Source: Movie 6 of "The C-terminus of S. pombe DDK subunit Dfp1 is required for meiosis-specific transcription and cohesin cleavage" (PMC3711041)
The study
The authors use a fission yeast mutant, dfp1-r35, which lacks the C-terminal 21 amino acids (within a zinc finger) of Dfp1, the regulatory subunit of the Hsk1 (Cdc7) kinase, to examine what this region does in meiosis.

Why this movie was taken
It belongs to a set (Movies 1-6) comparing chromosome segregation in live wild-type, single-mutant and double-mutant cells. File order points to the dfp1-r35 rec8Δ double mutant (rec8 encodes the meiotic cohesin); the genotype is not printed, so this is not certain. Cells of opposite mating type were mated and filmed on an agarose pad at 25°C. One chromosome I homologue carries a lacO array at lys1, near the centromere; LacI-GFP bound to it gives a focus (yellow). Single panel: GFP is a deconvolved maximum projection of nine z sections 0.5 µm apart, overlaid on transmitted light (grey). The printed clock runs from about 1 h 28 min to about 6.6 h (partly obscured); 40 frames. Scale bar 10 µm (red).

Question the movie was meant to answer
How does the tagged centromere region segregate, and how many spores form, in cells of this genotype?

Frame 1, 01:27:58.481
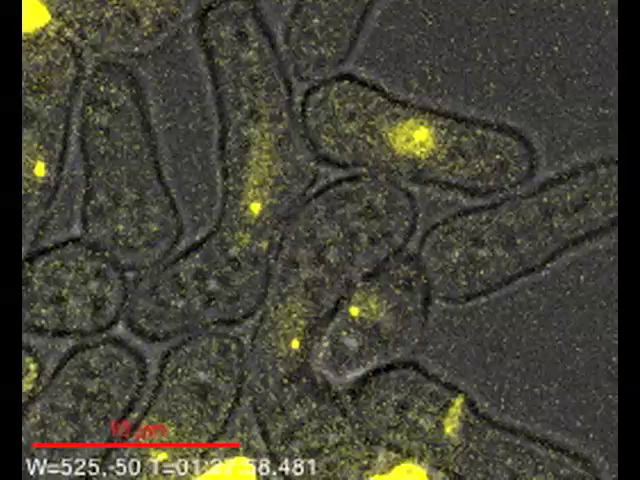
These are mating fission yeast. Haploid cells of opposite mating type fuse into a zygote, their nuclei join, and the diploid nucleus normally goes through one round of replication, horsetail prophase, two divisions and packaging into four spores. Only one chromosome I homologue carries lacO at lys1, so the LacI-GFP focus follows one pair of sister chromatids near their centromere, while unbound LacI-GFP faintly fills the nucleus. In wild-type meiosis I, Rec8 cohesin helps sister centromeres face the same pole, and they part only in meiosis II after the remaining centromeric Rec8 is cleaved. The Dfp1 C-terminus is needed for proper cohesin cleavage. If this is dfp1-r35 rec8Δ, the movie tests what happens when the Rec8 to be cleaved is absent; in other work, rec8Δ sisters often separate already at meiosis I.

At about 1 h 28 min, the long, bent cell in the upper centre has a nucleus drawn out along its axis with a single focus toward one end. This suggests horsetail prophase, though one frame cannot show the oscillation. Its sister loci are unresolved, hence still close together. The two central foci each sit in their own nuclear haze with a cell boundary apparently between them, so they probably belong to separate cells rather than to sisters already segregated. No spores are evident yet.

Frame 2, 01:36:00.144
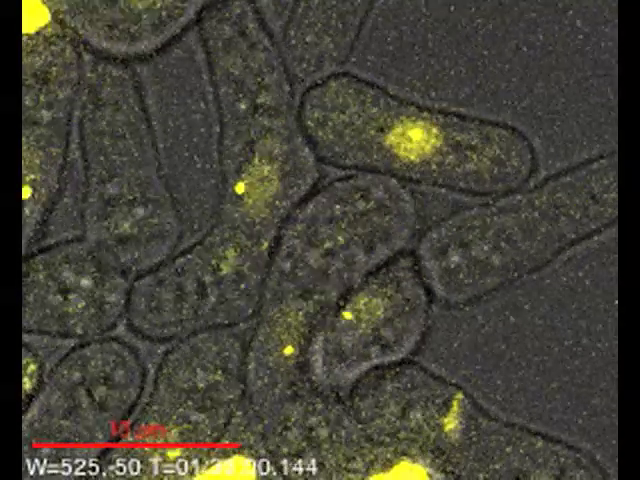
The nucleus of the bent zygote has drawn in from a long streak to a compact, rounder shape. Its single LacI-GFP focus has shifted by about 1 µm, from one end to the side of the nucleus. In horsetail prophase, dynein pulls on microtubules at the spindle pole body to drag the nucleus back and forth, and it rounds up when the pull slackens or reverses. This change could be such a turn or the end of horsetail movement. At eight minutes between frames, close to one oscillation, the two cannot be separated.

The focus remains single, so no sister separation is resolved. If Rec8 is absent, residual Rad21 cohesin probably helps hold this region together, as reported in other rec8Δ work.

The two central foci stay about 3.3 µm apart, each beside its own nuclear haze, so no segregation is under way between them. Their constant spacing fits separate nuclei but cannot exclude an earlier division. No spores are visible.

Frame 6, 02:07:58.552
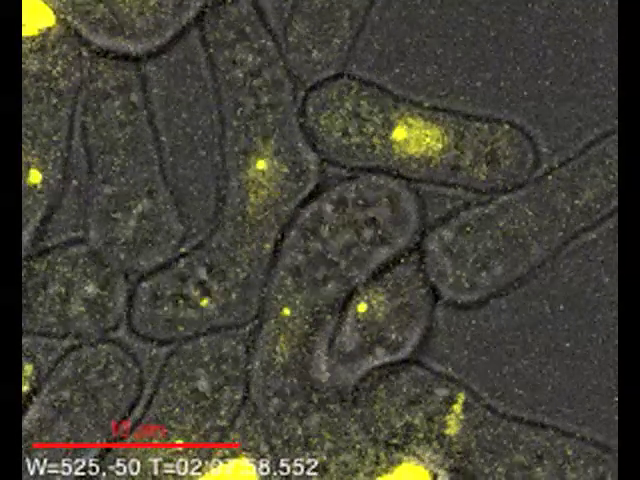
The bent zygote is still in prophase, probably with horsetail movement continuing. Its nucleus has stretched along the cell again after rounding up, so the earlier rounding looks more like a pause or turn than the end of the movement. The lys1 focus has moved about 1.5 µm, from the side of the nucleus to one end. It lies near that end at three successive time points, which may mean limited net travel or that the eight-minute sampling misses reversals. Telomeres rather than centromeres cluster at the spindle pole body in horsetail nuclei, so this end need not be the leading one.

The nuclear focus stays single. A second speck, about 70% as strong, appears only at this time point in the zygote's lower arm, about 7 µm away. It has no nuclear haze and the nucleus is undivided, so it is more likely a mobile granule than a segregated sister.

Of the two central foci, the one in the curved cell has switched from one side of its nuclear haze to the other, suggesting nuclear or chromatin movement there too. No division or spores are evident.

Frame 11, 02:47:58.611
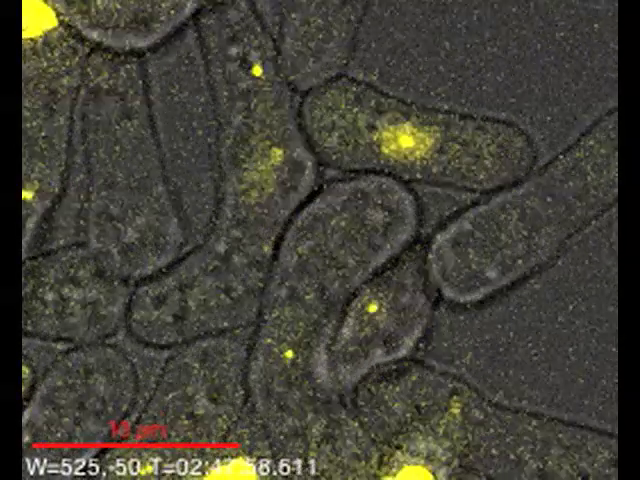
The bent zygote spent most of this interval in what looks like continuing horsetail prophase. Its lys1 focus crossed to the opposite end of the nucleus and back within about 16 minutes, so the earlier suggestion of limited travel now looks more like missed reversals. A dimmer second spot appeared about 1 µm from the focus at two separate time points, then was lost. This could be brief sister separation under weak cohesion, but the unequal brightness leaves it uncertain.

In the last eight minutes the bright focus disappeared from the nucleus, where only a faint spot remains, and a comparable focus appeared about 4 µm away in the upper arm. This may be the start of meiosis I, with the spindle pulling tagged chromatin poleward. However, the nuclear haze has not divided and none surrounds the distant focus, so a strongly stretched nucleus or an autofluorescent granule is also possible.

The neighbouring rod-shaped cell keeps one nucleus and one focus. No spores are visible.

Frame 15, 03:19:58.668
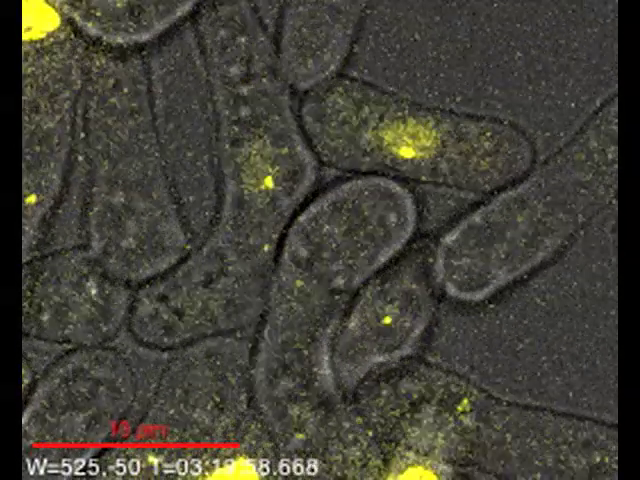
The bent zygote has not entered anaphase I. The focus was back at its undivided nucleus within eight minutes, so my suggestion that meiosis I might be starting was probably wrong. Tagged chromatin stretched out during horsetail movement would fit the brief excursion better. The lys1 focus then crossed from the lower end of the nucleus to the upper end, about 2.6 µm in eight minutes, and was back at the lower end by the last time point, so chromatin is still being moved. Meanwhile the nucleus became shorter and rounder. Dynein-driven pulling may be winding down before the first division, but an ordinary turn is still possible. Its sister loci remain unresolved. A different faint speck from the one seen earlier in the lower arm sits beside the bend, about 4 µm from the nucleus. It has kept the same place since the start while the nucleus moved, so it is probably an autofluorescent granule.

The neighbouring curved cell changed more. Its focus shifted, briefly became elongated, then was replaced by a dim speck with a small patch of haze about 3 µm away. Eight minutes later only weak specks about 7 µm apart remained. This could be sister loci separating on a spindle, as weak centromeric cohesion would allow, but the specks lack clear nuclear haze and the lower one may lie in another cell.

The rod-shaped cell keeps one nucleus and one focus. No spores are visible.

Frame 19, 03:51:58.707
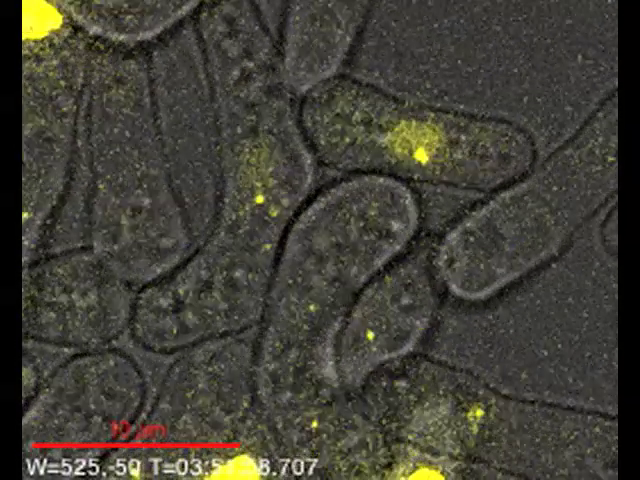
The bent zygote is probably still in horsetail prophase. Its lys1 focus crossed to the upper end of the nucleus in the first eight minutes, was back at the lower end by the next time point, and then stayed there while the nucleus lengthened. My suggestion that the pulling was winding down now looks premature, although the steadier position could mean slower movement or simply missed reversals.

A dim second spot now lies about 1 µm beyond the main focus. It could be a sister locus parting briefly under weak cohesion, but it is much fainter and the nucleus has not divided, so this is not segregation.

The curved cell's weak specks did not move steadily apart and still lack nuclear haze, which weakens the idea of sisters separating on a spindle there. The rod-shaped cell keeps one round nucleus, its focus shifting along the nuclear edge. That would fit an unmated cell with its centromere region near the nuclear envelope. No spores are visible.

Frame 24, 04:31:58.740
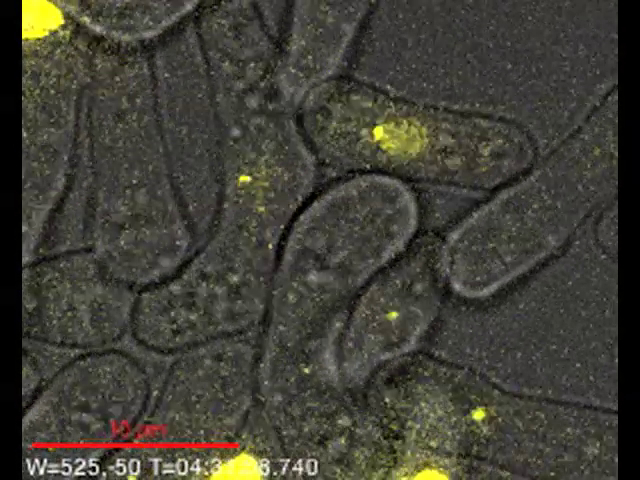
The bent zygote's nucleus is probably slowing and contracting late in horsetail prophase. Its haze has gone from a streak of about 3.4 µm to a smaller, fainter patch of about 2 µm, most of it between 4 h 16 min and 4 h 24 min. In that same step the lys1 focus, which had stayed at the lower end, jumped about 1 µm upward, and it then moved only slightly outward to one flank. Shortening and movement together would fit a last turn as dynein pull weakens before meiosis I, but missed reversals remain possible and an earlier rounding did reverse.

Horsetail-like stretching has now been seen over about 2 h 50 min, and its start was not filmed. In wild type at 26°C it lasted 121 ± 17 min in one study [PMC4359684], so prophase may be prolonged here. Durations in another 25°C protocol were longer, though [PMC8061692], so one cell cannot settle this.

The focus now looks slightly elongated, which could be sisters beginning to part under weak cohesion or chromatin moving during acquisition. The dim spots below it changed number and position between time points, which argues against a stable second sister locus. The nucleus has not divided.

The rod-shaped cell still has one undivided nucleus. Its focus has swung around the nuclear edge by about 2 µm, consistent with nuclear rotation or movement of a tethered centromere region. The curved cell's faint specks dimmed further, again without segregation. No spores are visible.

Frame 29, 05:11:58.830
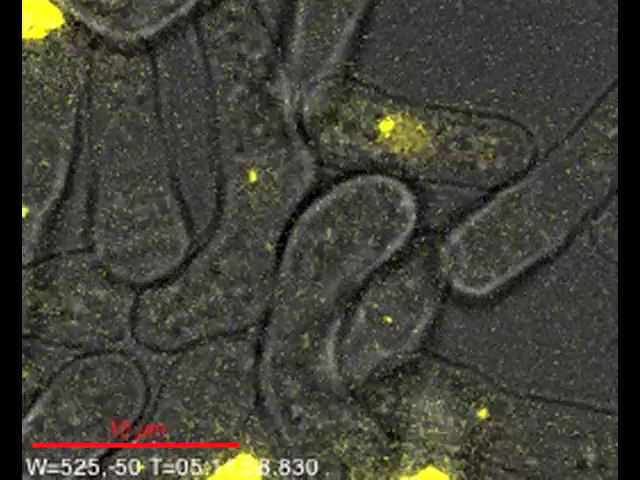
The bent zygote has probably stopped or greatly slowed its horsetail movement without starting meiosis I. Its nucleus, already contracting, was round and about 2 µm across by 4 h 40 min and appeared to stay compact as its haze faded. Over 40 minutes its lys1 focus remained on one flank, within about 1 µm of its starting position. Earlier roundings soon gave way to stretching, so this one better supports loss of dynein pull. The focus still dipped and crept back up, so the chromatin is not rigidly held. The wait without division could be a delay at meiotic entry or spindle attachment, or an arrest caused by imaging stress.

The sister loci remain unresolved; brief elongation of the focus did not become two spots. A faint speck about 3 µm below stayed fixed and lacks nuclear haze, so it is probably a granule.

In the rod-shaped cell, the focus crossed the single round nucleus, stayed for three time points, then returned, suggesting nuclear rotation or chromatin movement. No spores are visible.

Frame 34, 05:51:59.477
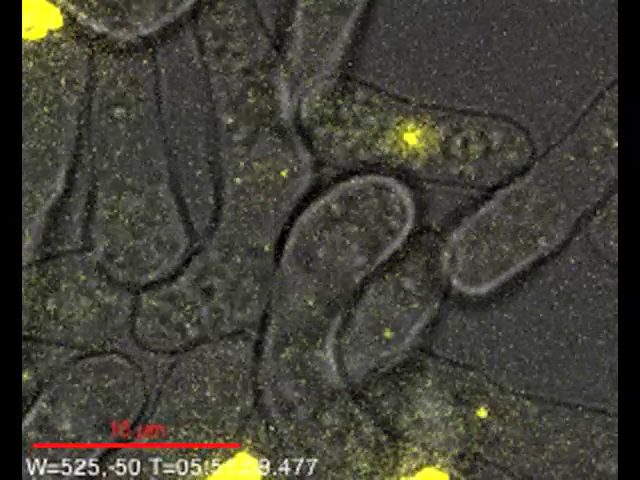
The bent zygote's lys1 chromatin is being rearranged, possibly at the onset of meiosis I, but sister separation is not yet shown. For most of the interval its nucleus stayed compact while the LacI-GFP focus dropped about 1 µm to the lower side, then returned. The focus then became irregular and, within the last eight minutes, gave way to a single dimmer focus about 1.4 µm away, on the opposite flank of the nucleus, with a little haze between.

The focus carries about half its earlier signal. That is what one of two parted sisters would give, as expected if Rec8 is absent and sister kinetochores attach to opposite poles. However, no partner is visible. A pale body on the other flank stands out in transmitted light but carries almost no LacI-GFP, so it is probably a cytoplasmic granule. Movement of an intact pair toward the edge of the sampled depth, or fading, would dim the focus too. The haze is not divided, so this is not yet segregation.

In the small cell nested in the curved cell, the single focus also dimmed to about half over the last two time points, without dividing. The rod-shaped cell keeps one nucleus, its focus shifting across it. No spores are visible.

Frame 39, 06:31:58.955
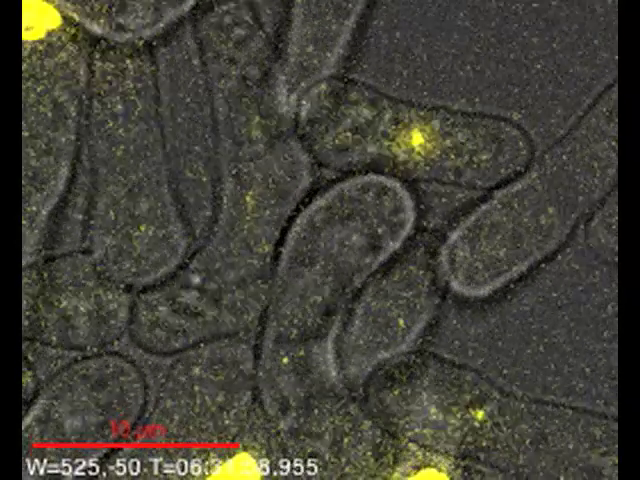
The bent zygote has probably gone through its first division, with the sister lys1 loci moving to opposite poles. Its LacI-GFP focus was lost for one time point. Two spots then appeared about 7.5 µm apart along the cell at 6 h 08 min and were about 4.6 µm apart eight minutes later. That order would fit anaphase spindle elongation, then spindle breakdown and relaxation of the daughter nuclei. A small haze then surrounded the lower spot while the upper one was barely detectable about 4 µm away, and now two faint patches lie about 3.5 µm apart. This is the best evidence yet for nuclear division.

Opposite poles is what rec8Δ work predicts, because sister kinetochores no longer face the same way. However, the spots are near background and one was nearly missed at times, so noise or a granule could account for some of them.

A second division and spore walls are not visible. The focus in the small nested cell faded almost to background without a stable pair appearing, so its fate cannot be read. The rod-shaped cell keeps one nucleus, its focus moving only within it, so it remains undivided.

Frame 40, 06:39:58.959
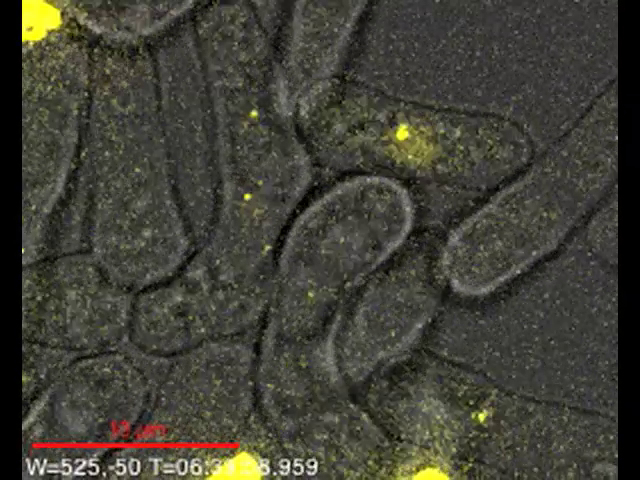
The bent zygote now gives its clearest sign that the sister lys1 loci have separated at the first division. Two sharp LacI-GFP foci of similar total signal lie about 4 µm apart along the cell, each within about 1 µm of where a faint nuclear patch lay eight minutes ago. One tagged homologue yielding one focus per daughter nucleus is equational segregation, the pattern expected if loss of Rec8 lets sister kinetochores attach to opposite poles. The near-unchanged spacing suggests the nuclei are resting after anaphase rather than still being pulled apart. This makes noise or a granule a less likely explanation, although the haze around each focus is very faint and a weaker speck lies near the lower focus. The speck further below is the stationary granule beside the bend.

In the rod-shaped cell, the focus moved less than 1 µm to the edge of its single nucleus, without dividing.

The movie ends here. No second division or spore walls have appeared, so this zygote's spore number is unanswered.

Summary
Fission yeast zygotes normally take one diploid nucleus through horsetail prophase, in which dynein drags the nucleus to and fro, then two divisions and spore formation. LacI-GFP on lys1 of one chromosome I homologue follows one sister pair near its centromere.

From 1 h 28 min to about 4 h 16 min, the bent zygote's nucleus repeatedly stretched and rounded while its focus shifted between ends, consistent with horsetail movement. The sisters stayed mostly unresolved, so something still held this region together; residual Rad21 cohesin does so in rec8Δ [PMC10917647]. The nucleus then contracted, was round by 4 h 40 min, and the movement slowed. At 5 h 52 min the focus was dimmer and displaced, with no visible partner. Two weak spots appeared 7.5 µm apart at 6 h 08 min and were 4.6 µm apart at 6 h 16 min, and two faint nuclear patches lay about 3.5 µm apart at 6 h 32 min. At 6 h 40 min sharp foci lay at or near both patches, 4 µm apart, so the first division had probably sent the sisters to opposite poles. The rod-shaped cell kept one nucleus throughout and had probably not entered meiosis. The curved and nested cells lost their foci and cannot be scored. No cell formed visible spores.

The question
The movie answers this partly. In the one zygote that could be followed, the tagged sisters probably segregated equationally at meiosis I. The 6 h 40 min pair, equal in signal, is the best evidence, supported by the weaker pairs at 6 h 08 min and 6 h 16 min and the divided haze. It resembles the same paper's presumed rec8Δ film, where one focus became two that moved far apart, and differs from its wild-type film, where both sister spots stayed in one nucleus and the other had none. This is the outcome expected if Rec8 is absent and sister kinetochores attach to opposite poles, and it would mean the Dfp1 truncation does not block division when there is no Rec8 to cleave. However, the genotype is inferred, the foci are dim, there is no spindle marker, and one zygote gives no frequency. Spore number is unanswered, because no second division or spore walls appeared.

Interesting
1. At 2 h 48 min a focus as strong as the whole array lay over 4 µm from the centre of the zygote's nuclear haze, a weaker spot stayed in the nucleus, and a bright focus was back there eight minutes later. Tagged chromatin may have been pulled out during horsetail movement, since chromosomes lacking Rec8 are less compact [PMC4830870]; a granule is possible. Confidence is low. Filming histone and spindle-pole markers every 30 seconds, with and without dynein, would test it.

2. Prophase looks slow. Horsetail-like movement lasted at least 2 h 50 min, and the round nucleus then waited at least 70 minutes before any sign of division. Wild type at 26°C took 121 ± 17 and 45 ± 16 min [PMC4359684], although another 25°C protocol gave longer horsetail times [PMC8061692]. The Dfp1 truncation could delay replication or the meiotic transcription that ends prophase, kinetochore attachment may be slow, or light stress may contribute. Confidence is low to moderate. Replication, tubulin and Mei4 reporters, cds1Δ and mad2Δ, and reduced illumination would separate these.

3. The zygote's nuclear LacI-GFP haze fell by roughly 70% before division, against about 30% in the rod-shaped cell. Zygotes may lose or stop making the protein, though weaker initial signal, bleaching or nuclear-envelope leakage could contribute. The difference is clear, its cause uncertain. A constitutive nuclear marker, with unilluminated controls, would test it.

